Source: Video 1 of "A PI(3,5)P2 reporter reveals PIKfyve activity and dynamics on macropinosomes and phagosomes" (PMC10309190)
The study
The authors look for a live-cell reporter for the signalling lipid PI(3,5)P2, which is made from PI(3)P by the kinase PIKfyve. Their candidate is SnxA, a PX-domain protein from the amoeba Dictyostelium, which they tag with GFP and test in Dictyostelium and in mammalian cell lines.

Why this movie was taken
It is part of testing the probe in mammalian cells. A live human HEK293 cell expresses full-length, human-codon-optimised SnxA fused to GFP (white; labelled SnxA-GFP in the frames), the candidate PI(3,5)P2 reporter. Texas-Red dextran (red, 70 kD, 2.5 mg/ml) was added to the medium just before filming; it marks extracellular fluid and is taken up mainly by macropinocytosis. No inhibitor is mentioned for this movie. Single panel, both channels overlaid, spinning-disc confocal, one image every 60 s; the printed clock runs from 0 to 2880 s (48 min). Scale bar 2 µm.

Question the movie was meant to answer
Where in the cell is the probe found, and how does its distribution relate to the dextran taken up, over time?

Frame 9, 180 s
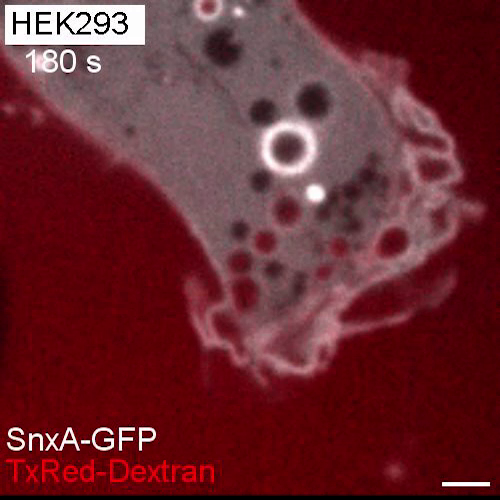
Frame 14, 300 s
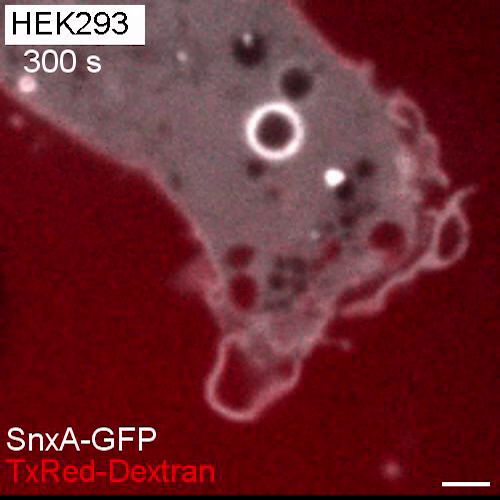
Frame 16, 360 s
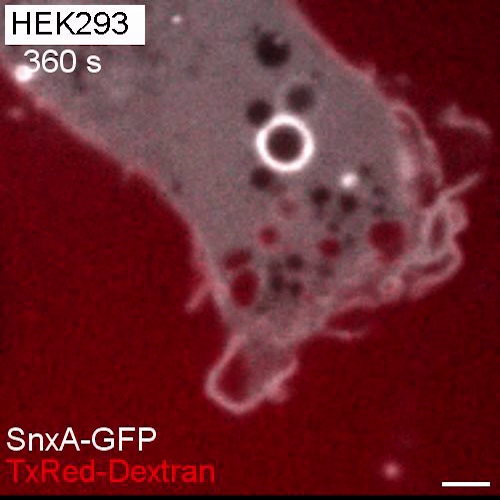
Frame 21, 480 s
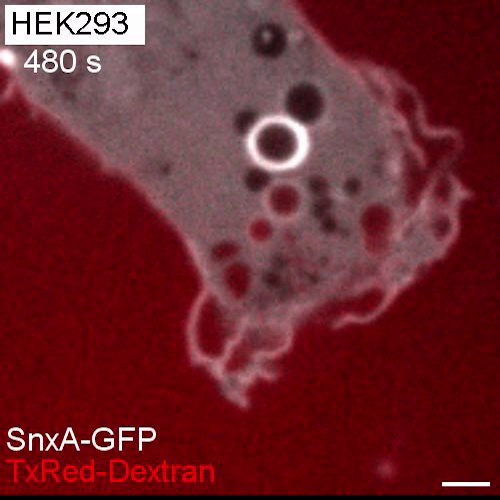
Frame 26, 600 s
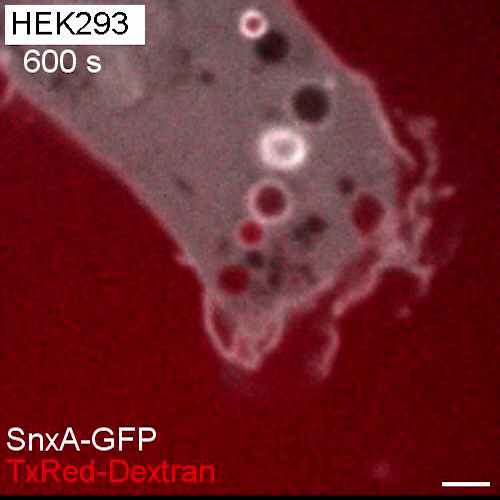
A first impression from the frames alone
One dextran vacuole switches from no SnxA rim to an all-round rim that keeps strengthening for about 15 minutes. Seen: the vacuole is cleanly cut with no real rim at 120 s and weakly rimmed at 480 s. It is continuously ringed by 540 s, and the notes give about 1.4, then 1.6, then 2.1 times cytosol by 1380 s. The lumen stays wide and dextran-filled, so it matures in probe signal without clear shrinkage. Inference: the slow, graded rise looks like continuing local synthesis or repeated membrane addition rather than a single switch. Known: PIKfyve makes PI(3,5)P2 from PI(3)P on maturing endosomes. The unexplained part is the long rise, which may reflect ligand accumulation, slow loss of a competing lipid or protein, or stepwise fusion.

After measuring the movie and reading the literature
Two swallowed vacuoles slowly gain a probe coat
In one human cell, two of the four swallowed-fluid vacuoles that were measured gained a coat of lipid probe that brightened gradually over 15 to 20 minutes, while the other two stayed bare for as long as they were measured.

No drug, PI(3)P marker or z-stack accompanies this movie, so the cause of what follows is untested. What is seen is a time course: in one HEK293 cell, two of four measured dextran vacuoles gain a SnxA-GFP rim gradually, and two do not.

The reported vacuole has no rim at 0-3 min (1.05-1.17 times cytosol, as for dextran-free dark vacuoles at 1.04-1.22). It reaches about 1.4 by 9-11 min, 1.6 at 14, 1.75 at 18-19 and 2.0-2.2 at 22-25, then levels off. Well-centred images alone still climb, and similarly defocused images at 7 and 15 min give 1.04 and 1.45. Its smaller neighbour, measured on its free side, goes from 1.01 at 8 min to 1.55 at 18-19 and about 1.8 by 27-31, though it shrinks, which makes its numbers less safe. Two other dextran-filled bodies stay at 0.82-1.02 while measured, to 20-21 min. The identity of the main vacuole through 4-6 min is plausible, not proven; the rise from 8 min does not depend on it.

Is it a switch, steps or a ramp? A ramp fits best among the models tried. One SnxA-bright, dextran-poor body docks at the junction of the pair at about 20 min. The raw rim then climbs faster (1.75 to 2.21 in four minutes), and the whole rim jumps from 1.76 to 2.03, which would favour delivery. But focus also improves then. With a focus term, the rise is 0.055 per min before docking and the step at docking is -0.01 +- 0.07. About two thirds of the gain came earlier. So the visible docking is not the main source, while small or out-of-plane fusions stay possible. Net synthesis by PIKfyve on the vacuole's own membrane is the best inference.

The pace may partly belong to the probe. The authors note that expressing a PI(3)P probe delays SnxA recruitment in Dictyostelium, and this HEK293 cell over-expresses SnxA itself.

The paper shows what appear to be the same pair, already rimmed, in Fig. 3G and calls the lipid transient. Its curves are for Dictyostelium phagosomes, which fill in about three minutes; in V2 one phagosome rises within about 75 s. Fig. S2 has fixed HEK293 cells but no time course. The nearest other result opened is a roughly 4-minute switch from PI(3)P probe to SnxA on single vesicles. What remains new is a slow, graded example in two vacuoles of one cell. It deserves a quantified repeat across cells and expression levels, and is not a new phenomenon.

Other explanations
1. Delivery by fusion of SnxA-positive bodies as main cause (20%). For: small SnxA vesicles dock and fuse as the rim appears in Dictyostelium; here a compact, SnxA-bright, dextran-poor body reaches the A/B junction at 19-21 min and dims from 378 to 216 units over 23-27 min; A's raw rim climbs faster and the whole rim jumps at 20-21 min. Against: most of A's gain comes before contact; step models fit worse; no focus-corrected step in A, and in B it is negative (-0.16 +- 0.06); A does not gain while the body dims. Only 1 docking event, one plane, 60-s sampling.

2. Probe buffering or slowed lipid turnover (not separable; 30% as a contributor). For: the cells are transiently transfected, and the authors report that RFP-2xFYVE expression delays SnxA recruitment in Dictyostelium, so probes can alter timing. No expression-level series exists for HEK293.

3. Focus, bleaching or display artefact as the whole cause (5%). Against: matched focus, absolute grey levels, C, E and the reference vacuoles. Display gamma is unknown, so ratios are not true fold changes.

4. Vacuole swapped at 4-6 min (10%). Weak dextran maxima persist nearby at 4 and 5 min, but there is more than one candidate, so identity is not proven. The rise from 8 to 27 min does not depend on it; the bare phase at 0-3 min does.

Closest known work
Nearest: PMC12667876 (bioRxiv 2025, passages opened). Same: single vesicles in live cells switch from a PI(3)P probe to SnxA. Different: about 4 min, a small subset of EEA1-FYVE vesicles; no rim time course of dextran-followed macropinosomes in the passages read. Its journal version, PMC13637729, was seen in listings only.

PMC13143211 (2026, passages opened). Same: SnxA build-up with docking and fusion of small SnxA vesicles; in situ synthesis plus delivery proposed. Different: Dictyostelium, faster, vesicles cluster before the rim.

PMC10309190 (source, opened). Same: SnxA rims on HEK293 dextran vacuoles, and graded curves for Dictyostelium phagosomes over about 3 min. Different: HEK293 kinetics not measured in the parts read.

PMC2726762 and PMC4973667: listings only.

Left as new: the slow graded course itself, in 2 vacuoles of 1 HEK293 cell.

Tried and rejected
First centring gave false ratios and the second stopped short of the rim; both discarded. A check hit its radius limit for A, so checks refit with a wider limit on the free side. Rejected: a single switch, and a whole-cell focus or bleaching trend. Not detected: a focus-corrected step at docking, or dextran concentration in A beyond the rise in the medium's own red signal (A/medium about 0.75 at 8 min, 0.82 at 23 min). The punctum tracker jumped to B at 17 min and after 28 min; those values are unused. The collar fit for E failed at 15 min.

Corrections to the first report: a second bare dextran vacuole (E) was added; B's rise is given from its free side; the steeper raw rise after docking and the whole-rim jump are now stated; novel-case probability lowered from 0.25 to 0.20.

